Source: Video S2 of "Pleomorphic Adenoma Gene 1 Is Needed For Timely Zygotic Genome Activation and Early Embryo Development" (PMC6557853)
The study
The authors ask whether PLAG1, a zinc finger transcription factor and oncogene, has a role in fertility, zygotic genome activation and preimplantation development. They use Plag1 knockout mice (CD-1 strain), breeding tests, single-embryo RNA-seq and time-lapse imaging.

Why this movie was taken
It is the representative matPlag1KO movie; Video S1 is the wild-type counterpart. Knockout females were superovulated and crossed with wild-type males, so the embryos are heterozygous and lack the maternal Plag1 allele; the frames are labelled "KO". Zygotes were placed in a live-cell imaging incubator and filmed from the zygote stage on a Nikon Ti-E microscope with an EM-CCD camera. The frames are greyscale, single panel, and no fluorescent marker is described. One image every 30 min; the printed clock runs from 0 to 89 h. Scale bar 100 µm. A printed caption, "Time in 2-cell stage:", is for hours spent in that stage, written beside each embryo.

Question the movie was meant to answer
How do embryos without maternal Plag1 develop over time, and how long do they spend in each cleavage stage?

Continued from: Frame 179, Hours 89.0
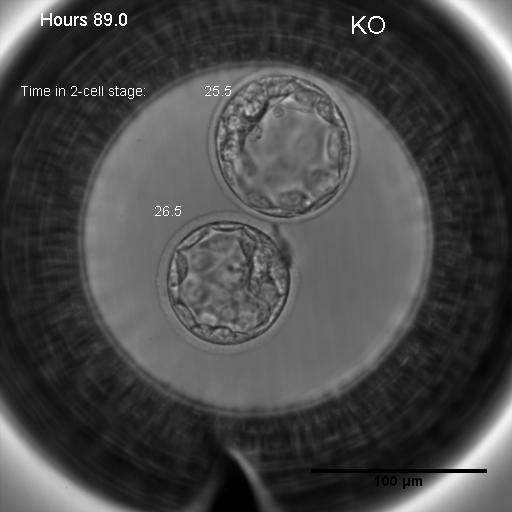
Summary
Stored maternal products drive the first cleavage, then the embryonic genome must take over for cleavage, compaction and cavitation. The zygotes divided at 1.0 h (upper) and 4.0 h (lower), and both then spent over 25 h as two cells. The upper embryo reached four cells at 26.5 h. The lower passed briefly through a three-cell state at 30.5 h and had four cells at 31.0 h.

Third cleavage ran from about 39 to 42 h in the upper embryo and 46 to 50 h in the lower. Fourth cleavage was under way by 51.5 and 56 h. Sustained compaction followed at about 55–57.5 and 62–63.5 h, probably through cadherin adhesion and cortical tension. Both embryos loosened from about 63 and 69 h and then smoothed again, probably during a fifth cleavage.

Clear lumens appeared at 77.5 and 84.5 h and merged into one main cavity by about 82 and 87 h. Both ended as expanding, unhatched blastocysts, their trophectoderm probably pumping ions, with water following, behind tight junctions.

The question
The movie answers this partly. Without maternal PLAG1, both embryos still reached the blastocyst stage (89.0 h), although the paternal allele may have helped. The printed counters give two-cell stages of 25.5 and 26.5 h, against 23.5 and 24.5 h for the two embryos in the wild-type movie. Both genotypes exceed the 20 h or so usually reported in mouse, so most of that excess is not due to PLAG1; 1 to 3 h remains. The four-cell stage lasted about 13 h in the upper embryo and 15 h in the lower, against 12 to 13 h in wild type. The eight-cell stage was roughly 9.5–12.5 h in the upper and probably near normal in the lower, but overlapping cells blur those limits. The one-cell stage cannot be timed because its start was not filmed. Slowed genome activation would fit but is not visible here, and two embryos per genotype cannot establish the difference. One wild-type embryo degenerated without cavitating, so these movies do not compare developmental competence either.

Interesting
First, the lower embryo's third cleavage followed lineage. The two-cell blastomere that divided first gave the two daughters that divided last, after about 18–20 h, while the other pair took 15–16 h (46.0–50.0 h). A difference arising in one two-cell blastomere, such as incomplete genome activation, DNA damage or ploidy, may have been inherited. I am fairly sure of the pattern, not of its cause; asynchrony at this division is known in other mouse embryos [PMC9174281]. Nuclear-reporter lineage tracing, γH2AX staining and single-blastomere RNA-seq would test this.

Second, both embryos compacted during or after the fourth cleavage, later than the usual eight-cell stage. Repeated mitotic rounding may mask or interrupt it. One of the two wild-type embryos did the same, so I doubt that PLAG1 explains it. Contact-angle measurements with E-cadherin and myosin reporters in both genotypes would help.

Third, the later embryo merged its lumens faster, in about 2–2.5 h against 4.5 h. Its epithelial seal may have been more mature, or its lumens fewer. My confidence is low, with one embryo each and a single focal plane. Three-dimensional lumen imaging, tight-junction staining and partial Na/K-ATPase inhibition could separate these.

